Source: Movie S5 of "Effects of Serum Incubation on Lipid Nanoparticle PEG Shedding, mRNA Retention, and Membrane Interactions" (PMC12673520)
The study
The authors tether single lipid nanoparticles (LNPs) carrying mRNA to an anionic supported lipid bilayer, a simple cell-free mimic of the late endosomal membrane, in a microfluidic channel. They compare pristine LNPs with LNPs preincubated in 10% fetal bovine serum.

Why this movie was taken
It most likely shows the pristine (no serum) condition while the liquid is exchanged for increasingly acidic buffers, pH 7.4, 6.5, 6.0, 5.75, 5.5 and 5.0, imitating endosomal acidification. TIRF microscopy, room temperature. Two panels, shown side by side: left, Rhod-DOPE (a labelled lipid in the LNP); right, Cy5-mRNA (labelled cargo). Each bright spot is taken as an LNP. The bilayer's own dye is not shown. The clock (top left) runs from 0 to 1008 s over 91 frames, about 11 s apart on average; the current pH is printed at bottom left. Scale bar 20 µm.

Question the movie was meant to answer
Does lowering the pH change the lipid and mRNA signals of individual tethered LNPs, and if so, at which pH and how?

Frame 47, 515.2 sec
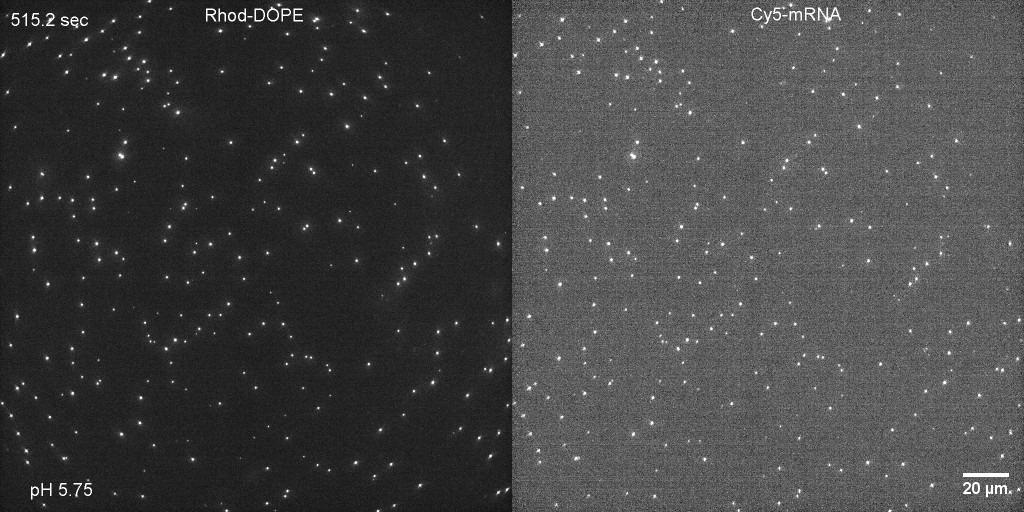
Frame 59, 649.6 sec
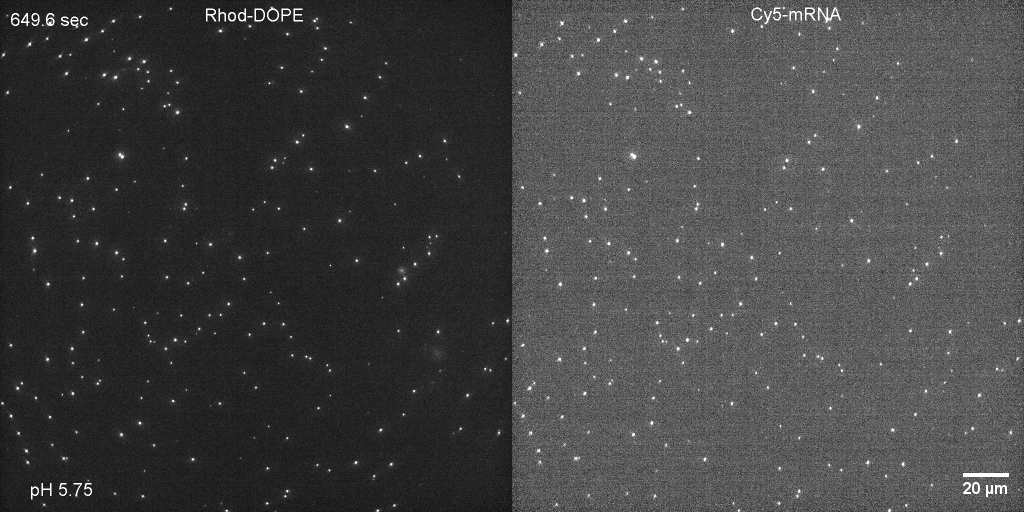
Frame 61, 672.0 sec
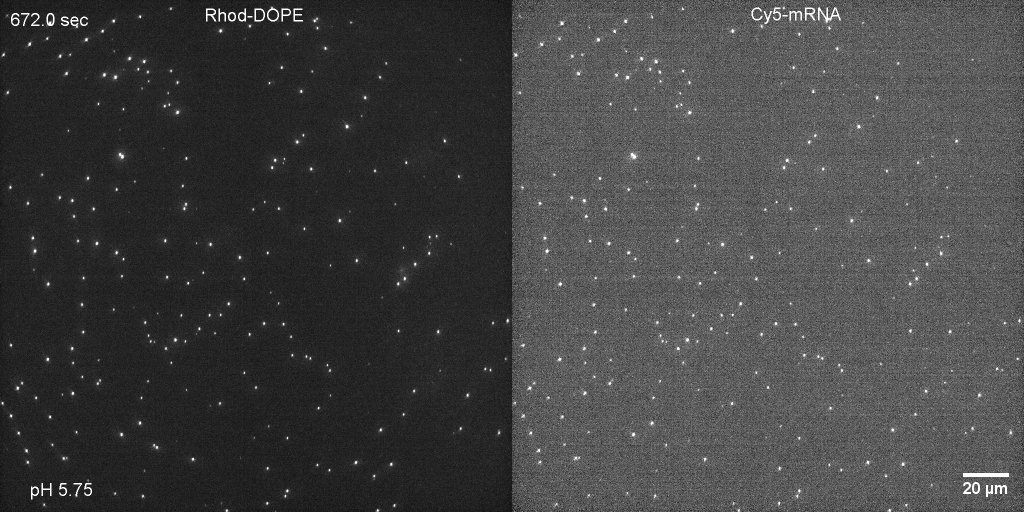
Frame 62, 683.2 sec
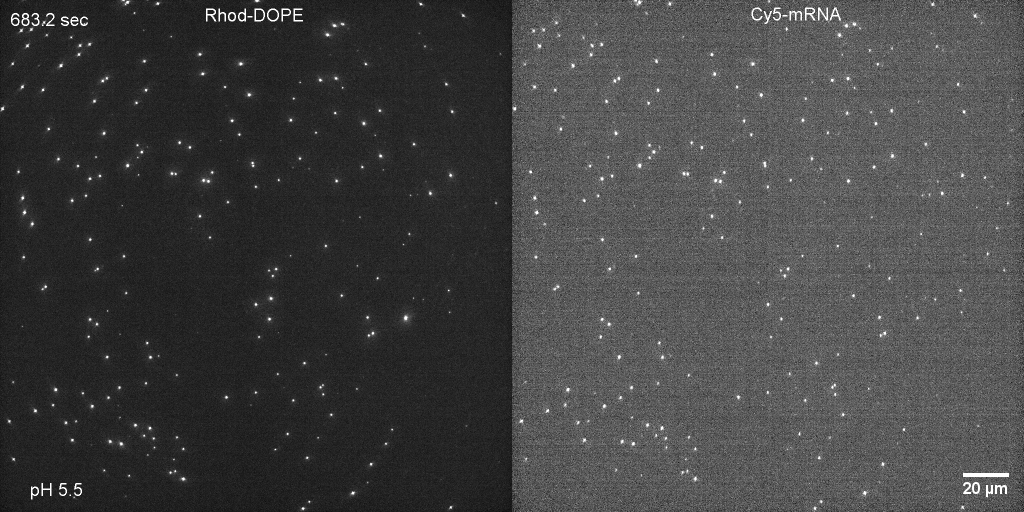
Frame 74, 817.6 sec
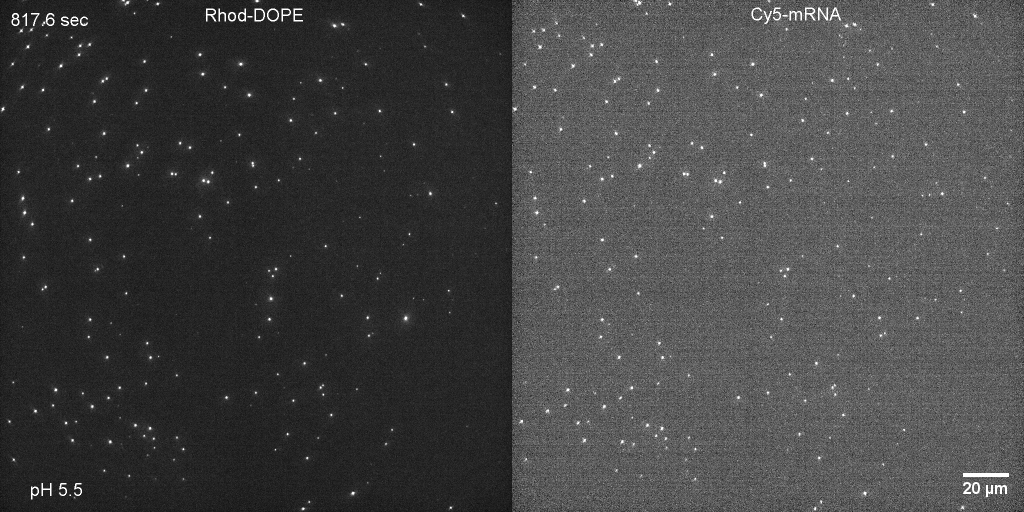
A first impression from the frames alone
Cargo retention after lipid loss rises as pH falls, so the pH that best transfers lipid is not simply the one that best frees mRNA. At pH 5.75 about a third of the particles that lost lipid kept more than a quarter of their mRNA signal. At pH 5.5 about seven in ten kept a compact mRNA point, and at pH 5.0 all five did. The likely cause is that more strongly charged residual ionizable lipid holds mRNA at the remnant or on the anionic bilayer. If so, deeper acidification would trap cargo, leaving a narrow window for release. Alternatively, the late-fusing subset may differ in composition, because susceptible particles are used up in order. The numbers are small at pH 5.0 and the retention criteria are not identical between steps.

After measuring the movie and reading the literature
Later-fusing lipid nanoparticles keep more mRNA behind
In one movie of mRNA-carrying lipid particles merging with a model endosome membrane, those that merged at pH 5.5 left about half of their mRNA stuck at the spot, against a fifth at pH 5.75, but the stepwise experiment cannot tell whether the acidity or the nature of the last particles to merge is the cause.

When an mRNA lipid nanoparticle fuses with an anionic bilayer, its labelled lipid spreads away within a second. The first reader proposed that more mRNA stays behind as the fusion pH falls, because charge traps it.

What cannot be shown comes first. Each pH was reached in sequence and filmed in a different field, so acidity and selection of the last particles are inseparable here; direct pH jumps are needed. At pH 5.0 only two clean mRNA-bearing events exist, 6.0 versus 5.75 is not significant (p=0.30), and the serum movie repeats the direction only at p=0.08.

What is seen: re-scored with one rule, median retained Cy5 was 0.20 at pH 5.75 and 0.53 at 5.5 (p=9e-5); 13 of 34 against 11 of 13 kept more than a quarter (Fisher p=0.008). The gap survives fits without saturated pixels, brightness and wait adjustment, other thresholds, dropping early events and splitting the field. Survivors bleach by under 10% per step.

What it may mean: residual labelled lipid rises in parallel (0.03 to 0.12) and tracks retained mRNA in three of four groups. That suggests late fusers disintegrate less completely and leave a lipid-mRNA remnant. The support is limited. In the main movie alone residual lipid explains about half of the gap (0.25 to 0.14, t=2.8 left), and Cy5 bleed into the lipid panel is bounded near 0.05-0.08, not excluded; at 0.10 the link at 5.75 would vanish. Some pH 5.5 events keep mRNA with little visible lipid.

Acidity alone does not set retention: at pH 5.75 serum particles keep 0.50 and pristine ones 0.20 (p=3e-4). A depletion account orders the five groups well, but a pH-plus-serum model fits equally, and wait within a step has no effect (rho 0.04). The reader's 'narrow window for release' is not shown.

The source paper reports efficiency, wait time and the signals of particles that fuse, not the residue (Figs 1, 4, 5 and SI). The group's 2024 paper already reports about 30% of mRNA left at the site, including a direct step to pH 5.6, and credits charged MC3. Retention is thus known. New, as far as searches went, is its rise across the series together with residual lipid. Limits: one field per pH, 13 events at 5.5, 11 s frames, 8-bit display-scaled video.

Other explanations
1) Acidity itself: more charged ionizable lipid binds mRNA (about 30%; can act together with incomplete disintegration). For: direction of trend; BMP chosen because it stays charged; the 2024 paper saw firm mRNA binding at pH 4.5. Against: at the same pH 5.75 serum particles keep 0.50 (n=17) and pristine 0.20 (n=34), p=3e-4, so pH alone does not set retention (serum may itself alter binding). Also, the 2024 paper's direct step from 7.5 to 5.6 lost about 70% and kept about 30%, less than 0.53 here, but on a POPS bilayer with different optics, so weak.
2) Depletion: last fusers differ (about 50%; also overlaps with the best explanation). For: sequential design; paper's Fig 5 later fusers are brighter; the five group medians follow cumulative fusion (0.10, 0.20, 0.28, 0.53, 0.50). Against: within-step wait does not predict retention (rho 0.04, p=0.57, n=164), and at 5.5 runs the other way (rho -0.54, p=0.06); brightness adjustment leaves the effect; rank does not beat pH-plus-serum (AIC -517.9 vs -519.8).
3) Bilayer loaded with ionizable lipid by earlier fusions (about 5%): no within-step rise.
4) Saturation, bleaching, mobility, thresholds (about 5% for 5.75 vs 5.5): tested. Mobility does spoil 7.4, 6.5 and part of 6.0.
5) Field or channel variation (about 15%): single field per pH; cannot be tested further here.

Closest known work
Nearest: PMC11363135 (opened at length; ACS Nano 2024, same group, same lipid composition, POPS bilayer). Known there: on fusion about 70% of Cy5-mRNA is lost and about 30% stays at the site, attributed to mRNA on charged MC3, with >90% of Rhod lost; Fig 2 example is a direct 7.5 to 5.6 step; particle-to-particle variation in mRNA loss is mentioned; mRNA firmly bound at pH 4.5 and mostly mobilised at 7.5. Left as new: comparing per-event retention between the steps of a series, and its link to residual lipid.
PMC9798854 (opened in part): about 50% of Cy5-mRNA remains after pH reversal; not by fusion pH.
PMC12130878 (opened in part): scattering, Rhod and Cy5 drop at pH 6.0 only.
PMC9264317 (abstract only): ensemble lipid insertion greatest at pH 6.5 and 5.5.
PMC13593736 (abstract only): polymer-carrier review arguing escape and release trade off through charge.

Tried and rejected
Rejected as explanations of the 5.75-5.5 gap: saturation, bleaching, drop threshold, brightness, wait time, early-frame events, position in the field. Tried and inconclusive: rank versus pH (only five groups), crosstalk (bounded near 0.05-0.08, not excluded). Discarded: counts at pH 7.4 and 6.5, where mobility mimics loss. Withdrawn from my first draft: that several retained-mRNA spots had no Rhod (only the lowest of 13 did at 5.75, none of 10 at 5.5), and that residual lipid absorbs most of the pH effect (about half in the main movie alone).

